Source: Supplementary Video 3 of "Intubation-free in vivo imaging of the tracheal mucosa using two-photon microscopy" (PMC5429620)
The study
The authors image the surgically exposed trachea of living, anaesthetised, spontaneously breathing mice by two-photon microscopy through a coverslip window. They compare two ways of holding the trachea still: a tube inside it (intubated), or adjustable supports pressing gently from the sides (intubation-free).

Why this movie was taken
It is the intubated example in the comparison of the two setups. The mouse is CAG-ECFP, so cells of all types are fluorescent (cyan); the label does not identify a cell type. 155 kDa TRITC-dextran (red), a fluorescent tracer that labels the blood, was injected into a vein before acquisition. Three panels show the same field: left, CAG-ECFP; middle, TRITC-dextran; right, merge. The field contains blood vessels and the surrounding tracheal tissue. The printed clock (h:mm:ss) runs from 0:00:00 to 0:59:30 over 120 frames, which implies about 30 s per frame. Scale bar 70 µm.

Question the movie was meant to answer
How do the distribution of the injected dextran and the position and movement of fluorescent cells behave over about an hour of imaging in the intubated trachea?

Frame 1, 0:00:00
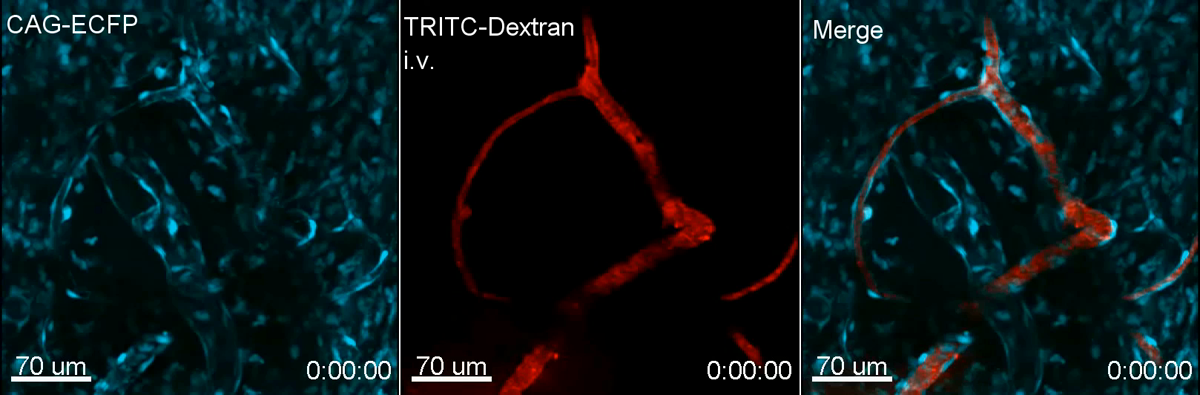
The tracheal mucosa is a thin airway lining whose connective tissue is fed by small vessels and patrolled by immune cells. Its endothelium lets water and small solutes cross but normally holds back most large molecules. The 155 kDa dextran therefore reports plasma: it should stay in the lumen while the barrier is intact, and spread into the tissue if inflammation or injury opens junctions, classically in venules. CAG-ECFP marks cells of all types, so their identity must be inferred from shape, place and behaviour. The hour of imaging asks whether the barrier holds and whether cells move in the intubated trachea.

At the start, the vessels are perfused and largely retain the tracer. Dextran fills a vessel about 10 µm wide upstream and 15 to 18 µm along its middle, probably a small venule, and a thin, capillary-sized branch about 5 µm wide, with sharp edges and dark tissue beside them. A faint haze around the lowest segment could be early leakage or out-of-focus vessel. Dark streaks in the lumen fit blood cells displacing plasma as they flow; a dark gap of about 6 µm at the wall could be an adherent leukocyte. ECFP-positive cells line the vessels, probably endothelium and perivascular cells. Elongated ECFP-bounded channels inside the loop lack dextran, so they may be lymphatics or unperfused vessels. Compact cells crowd the surrounding tissue; one frame cannot show which are motile.

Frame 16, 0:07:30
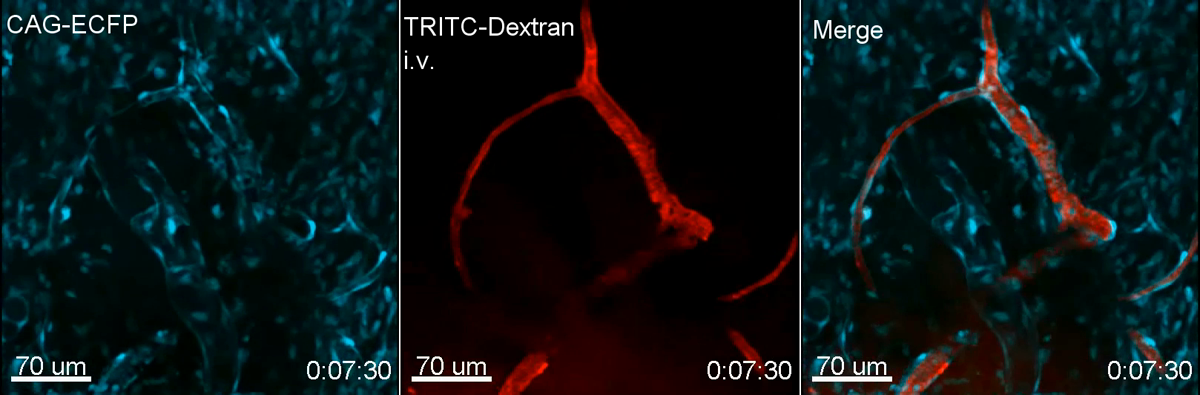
The barrier is probably failing locally: dextran is escaping from a vessel near the lower segment and spreading through the interstitium. The haze is weak at first, clearer by 2:30, and then broadens over roughly 100 µm, reaching faintly into the loop by 7:30. This steady outward growth favours early leakage as the reading of the first haze. The main vessel and curved capillary stay sharply outlined higher up, so opening is not uniform. Venular junctions loosened by inflammation or mechanical injury could explain it, but the exact source is unseen.

The oblique vessel segment dims progressively and is faint by about 7:00, and the capillary's lower end drops out at about 4:00, while ECFP-positive channel walls change in definition. That combination suggests local tissue shift out of focus more than lost perfusion. Dextran is too faint to show whether it enters the channels. A round, dextran-excluding gap stays near the same outward bulge of the venule wall for several minutes, as an adherent leukocyte would, and others recur near the bend. Most ECFP-positive cells hold their positions.

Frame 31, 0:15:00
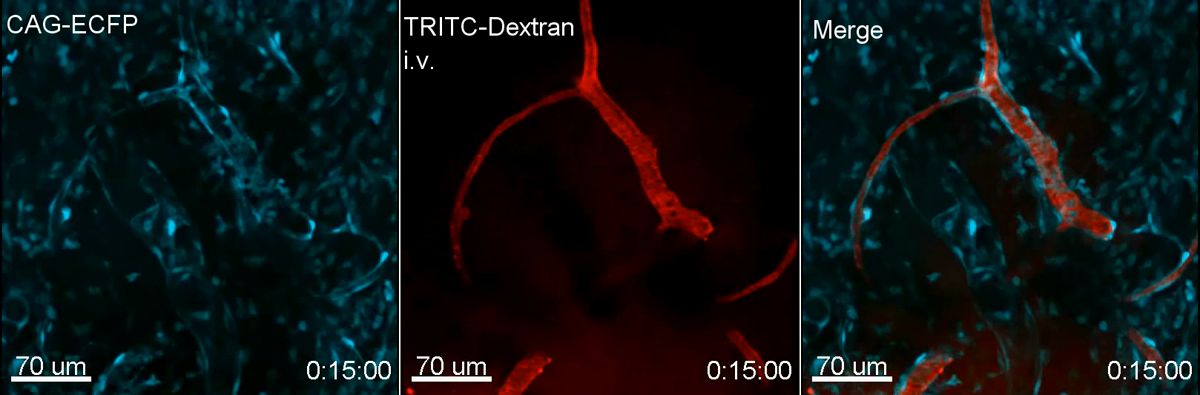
The leak is spreading beyond its first site: dextran now fills much of the interstitium inside the loop and, from about 10:00 to 12:30, also forms a faint haze on the outer side of the main venule. A darker zone below the bend separates this haze from the stronger one near the lower segment. That hints at a second leak, perhaps from the venule itself, although spread from outside the focal plane is possible. The lumen stays bright, so plasma can keep supplying tracer. Dark patches persist in the loop, so spread is uneven, perhaps because cells or vessel walls restrict it.

The oblique segment is nearly lost by 15:00, still best explained by tissue shift. Round, dextran-excluding gaps change position along the lower venule and several lie near the bend at 15:00, as expected for leukocytes slowed at an inflamed wall. ECFP-positive cells beside this stretch become more distinct, which could be recruitment or focus; crossing of the wall is not resolved.

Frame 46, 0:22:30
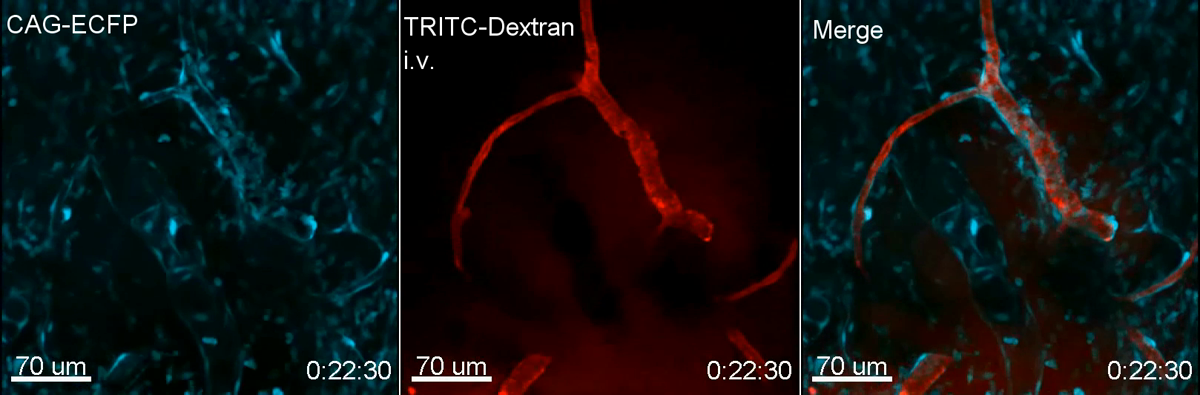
Plasma leakage is intensifying around the lower main venule, and the venule wall at the bend is probably one of the sources. Dextran haze on its outer side brightens, most clearly between 19:00 and 22:30, and at 22:00 a plume roughly 15 µm across stands directly against the outer wall of the bend, with small dark gaps at its base. The plume has dispersed by 22:30, while the haze beside the bend stays brighter than before. A brief local escape of plasma, perhaps beside a leukocyte in the wall, explains this better than steady spread from the first leak, although a source below the plane could add to it. The lumen stays filled, so the supply continues.

As the interstitium fills, an elongated tracer-poor region inside the loop stands out more sharply. It follows the ECFP-bounded channels, so it is probably the inside of a walled, tube-like structure that dextran does not readily enter. The rounded zone below the bend is dim in both signals, suggesting cell-poor tissue or optical shadowing.

Round gaps of about 5 µm gather and redistribute along the lower venule from 16:00 to 21:00, then become fewer at 22:30. This fits leukocytes interacting transiently with an activated wall, but individual cells cannot be followed inside the lumen. Most ECFP-positive cells outside stay put; a few compact cells shift along the outer wall, without resolved exit into tissue. The oblique segment is lost by 19:00.

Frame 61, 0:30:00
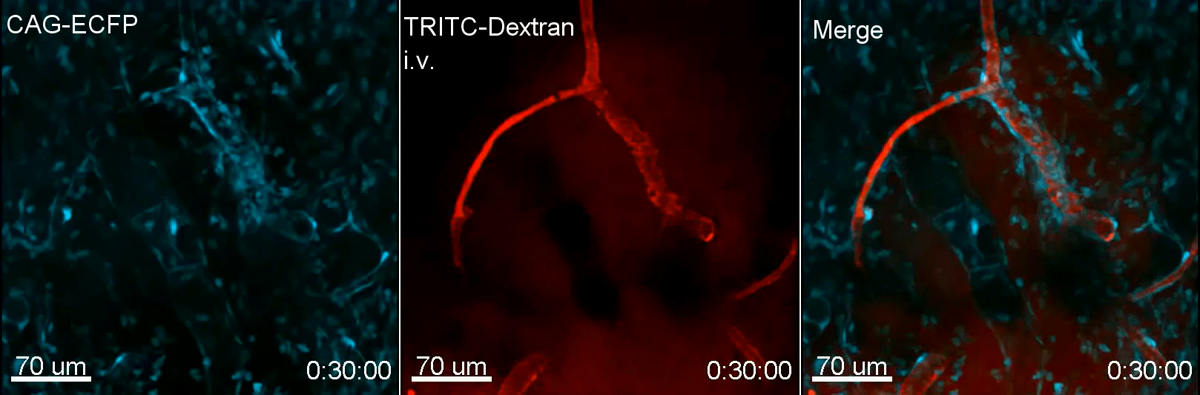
Cells are now accumulating in the venule and beginning to leave it, while plasma continues to escape. At 23:00 a compact ECFP-positive cell protrudes from the outer wall of the lower venule; by 23:30 it is separate from the wall, and by 24:30 it has moved about 20 µm, roughly 14 µm/min. Most cells that can be followed on this side also move away from the vessel, so leukocyte emigration is the best reading, although the label does not identify the cells and the passage through the wall itself is too brief to see.

Round, dextran-excluding gaps multiply along the lower stretch, and from about 26:00 its dextran-filled lumen becomes ragged, narrower and dimmer, most obviously by 30:00. Over the same minutes ECFP signal along this segment rises by about half, forming a denser sleeve. This fits leukocytes sticking to an activated wall and displacing plasma, which weakens my earlier view of mainly transient contacts. A shift of focus toward the vessel's wall could produce part of this.

The curved capillary instead becomes brighter and more uniform from about 24:00, and by 28:00 is about twice as bright as earlier. It may be carrying fewer red cells, or moving more slowly, as the venule obstructs; better focus could also contribute. A small dark gap near its junction at 29:00 and 30:00 may be a blood cell.

Haze beside the bend surges again around 24:00 and then falls back, so leakage there is probably intermittent. Interstitial dextran evens out inside the loop and, outside the venule, reaches up toward the branch point. Compact tracer-poor patches persist within the ECFP-walled tube.

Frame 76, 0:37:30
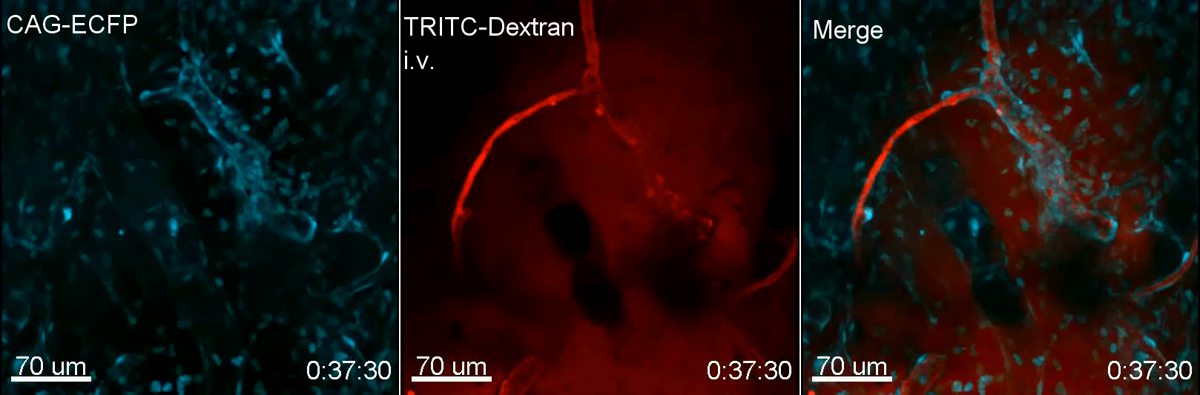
The venule is losing its plasma column, probably because packed cells now block much of it. At 31:00 its lower lumen is studded with round, dextran-excluding gaps; by 32:30 the dextran is ragged, and by 37:30 only thin strands and bright specks remain, while the ECFP sleeve stays dense. Similar gaps reach the branch point by 36:00 to 37:30. The specks may be trapped plasma or tracer taken up by cells. Vessels at the lower edge also fade a little, so a focus shift may contribute, but the persistent sleeve argues against it being the whole cause. The capillary stays bright, so tracer loss is not general.

Emigration from the venule becomes a stream. One compact ECFP-positive cell leaves the upper venule at about 31:00 and is about 35 µm farther from it by 34:00; others stretch out from the lower outer wall from about 34:00, and by 36:00 to 37:30 many separate cells are moving through the tissue beyond it. Those that can be followed travel at about 10 µm/min, mostly away from the vessel, and small dark gaps appear in the interstitial dextran there. Such fast amoeboid crawling fits neutrophils, which are known to move through tissue faster than most immune cells (PMC9038224), but the label does not identify them. Interstitial dextran rises there in uneven surges, especially beyond the bend, so leakage probably continues nearby. Two rounded patches inside the loop still exclude it.

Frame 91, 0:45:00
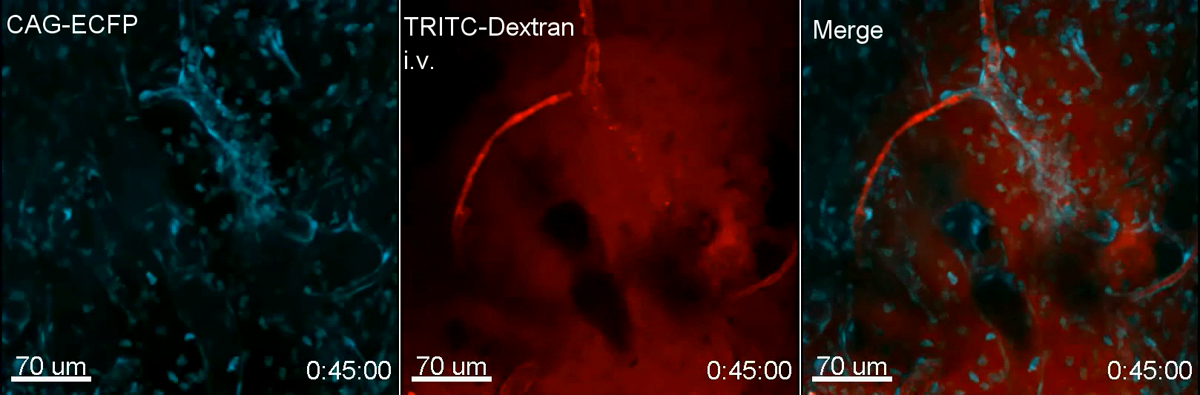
The venule is now almost emptied of plasma, and the obstruction probably extends to its junction. Its remaining dextran strands break into sparse specks by 45:00, while the ECFP sleeve remains. Rounded gaps recur at the junction, the upper trunk becomes uneven, and the capillary thins and loses tracer continuity near the branch, as expected if packed cells are now hindering exchange there too.

A bright pool roughly 15 to 20 µm across appears in the lower venule at 40:00 to 41:00, breaks into fragments and largely clears by 42:30. Plasma briefly squeezing between cells explains this better than uptake, so the earlier specks are also more likely trapped plasma.

Cells keep streaming out of the crowded venule. Compact ECFP-positive cells move through the outer tissue at about 13 µm/min, and most that can be followed end farther from the vessel than they began, one of them by more than 50 µm between 41:00 and 45:00. This directional spread, with matching dextran-excluding gaps, supports leukocyte emigration and argues against a focus shift merely revealing resident cells.

Interstitial dextran keeps rising. Beyond the bend, a patch that was already slightly bright flares at 45:00. It had surged before, so an intermittent leak at the bend or from the neighbouring vessel is likely; a focus shift could exaggerate it.

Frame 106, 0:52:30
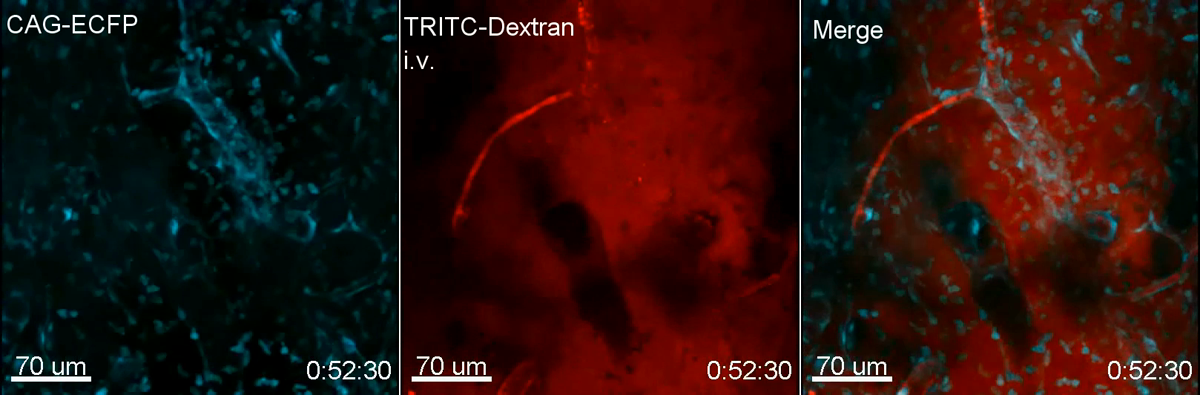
The venule stays nearly blocked, but plasma still slips through it in brief pulses. Bright dextran pockets lie in its middle and lower part at 46:00, below the junction at 47:30, further along at 49:00 and near the bend at 51:00, with almost none at 50:00 and 52:30. Such short-lived pockets fit plasma squeezing past packed cells better than a fixed clot or tracer uptake. The trunk at the junction breaks into beads separated by dark gaps by 52:30, so crowding probably now hinders flow there too; the capillary keeps its tracer.

The ECFP sleeve looks looser from 50:00, and many compact cells crawl separately along its flanks and into the tissue beyond, now on the inner side of the vessel as well. On the outer side they move at about 10 µm/min, and those drifting away from the venule clearly outnumber those moving back toward it. Matching dark gaps dot the brighter interstitial dextran. The venule is therefore probably still supplying leukocytes to the tissue, and the looser sleeve may partly reflect their departure.

Interstitial dextran continues to rise and even out. The patch beyond the bend flickers: it is bright at 46:00, weaker by 48:00 and bright again at 49:00, and then stands out less as the tissue around it catches up. Repeated small leaks would explain this, though shifts of focus could too.

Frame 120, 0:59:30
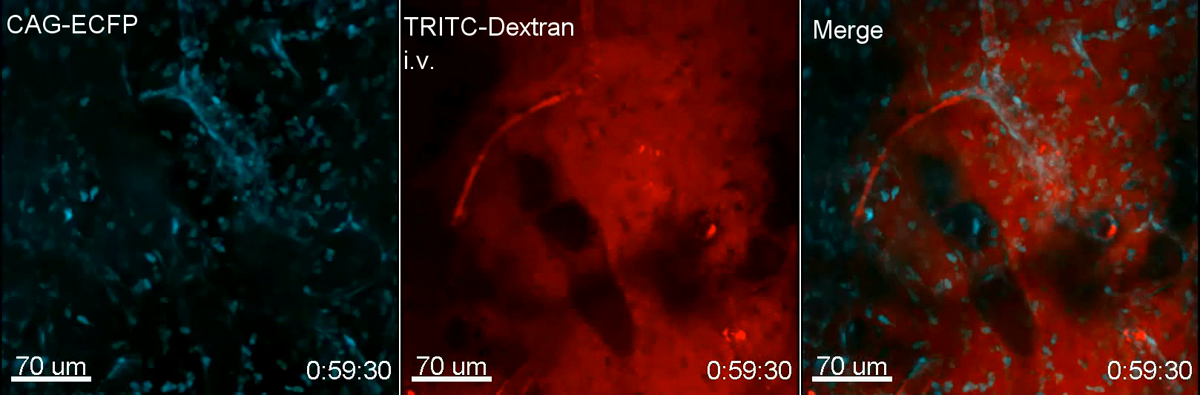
Plasma still reaches the crowded venule, but in remnants, and some of it now lingers. Bright dextran pockets appear among its packed cells at 56:00 and 57:00, are absent at 58:30 and form a looser cluster at 59:30. At the bend, a dextran crescent inside the ECFP-bounded wall persists from 56:00 onward, suggesting nearly stagnant plasma, though tracer held by cells is possible. The upper trunk's beads almost vanish by 59:30, so obstruction probably extends upstream, with some focus loss. The thinner capillary retains tracer.

A similar change may affect a second vessel near the lower edge, where dextran pockets appear at 55:30 beside an ECFP-positive streak, change shape, and cluster by 59:30.

Leukocyte-like cells are still spreading into the tissue. Compact cells with matching dextran-excluding gaps crawl at about 12 µm/min, and on the venule's outer side nearly all that can be followed end farther from it. Dextran now pervades the interstitium, so barrier failure has been sustained. The dark bodies inside the loop remain much dimmer than the tissue around them and lie within the ECFP-walled tube, which narrows between them like a chain of chambers. A valved lymphatic is a possible reading, but a gland or another closed duct is not excluded. This movie alone cannot show that the tube caused the inflammation.

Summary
The mucosal venule should carry plasma behind an endothelial barrier and, when inflamed, become a site where large molecules leak and leukocytes adhere and emigrate. At 0:00:00 dextran was largely confined to the vessels, with a faint haze low in the field. The haze spread from about 2:30, filled much of the interstitium inside the capillary loop by 15:00, and pervaded most of the tissue by 59:30, partly through surges beside the venule's bend (22:00, 24:00, 45:00). Round, dextran-excluding gaps, probably leukocytes, gathered along the venule from about 16:00. From 23:00 single compact cells could be seen leaving its outer wall, and from about 36:00 many crawled through the tissue at about 10 to 13 µm/min, mostly away from it. From 26:00 the venule's dextran column became ragged; it was thin strands by 37:30 and sparse specks by 45:00, while an ECFP-positive sleeve persisted. Packed cells probably obstructed the lumen, with short-lived plasma pockets afterwards. The curved capillary kept tracer along much of its length. Together these changes fit acute inflammation with plasma leakage and leukocyte emigration.

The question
For dextran the answer is clear: it starts almost entirely intravascular (0:00:00), enters the tissue within minutes, and is widespread by 45:00 to 59:30. The first source lies unseen near the lower segment; the bend is probably another. For cells, many ECFP-positive cells hold position, whereas leukocyte-like cells accumulate in the venule (30:00), emerge from its wall (23:00 onward) and spread outward (37:30 to 59:30). Outward tracks outnumber inward ones in every interval from 22:30, so a change of focus alone does not explain their appearance. Their identity is not shown, and the moment of wall passage is faster than the sampling. The paper's intubation-free CAG-ECFP movie, with the same tracer over the same hour, keeps dextran in the vessels with almost none in the tissue and shows no comparable cell-packed venule. This supports the authors' conclusion that intubation causes the inflammation and leakage, although it is a different field and one movie per condition cannot separate the tube from other differences between preparations. In other work, repeated airway distension raised leukocyte adherence in mouse tracheal venules within an hour (PMC4152173), so mechanical stress is a plausible trigger.

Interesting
First, leakage is visible well before the first resolved emigration (2:30 versus 23:00) and before the lumen fills with cells. Reviewed work treats leakage and leukocyte crossing as separable, including in rat tracheal vessels (PMC12579809), and the early leak fits that. The later plume at the bend (22:00) may instead accompany a cell in the wall. Confidence is moderate for separation and low for the plume; neutrophil depletion with a neutrophil reporter and faster sampling would test both.

Second, the venule loses its plasma column while the connected capillary retains tracer and brightens about twofold between about 21:00 and 28:00. This could reflect venule-specific adhesion, with the capillary draining elsewhere or holding stagnant plasma. Confidence is moderate for selective obstruction and low for flow, because focus contributes. Line scans of red-cell speed, z-stacks, platelet labelling and adhesion-blocking antibodies would separate leukocyte plugging, thrombus and drift.

Third, the dark bodies inside the loop lie in one ECFP-walled tube with narrow waists and stay far dimmer than the tissue to the end. A collecting lymphatic is a candidate, because such vessels have tighter junctions than initial lymphatics (PMC10175597); a gland or duct is another. Confidence in identity is low; z-stacks with LYVE-1, PROX1 and epithelial markers, plus a smaller tracer, would distinguish these.

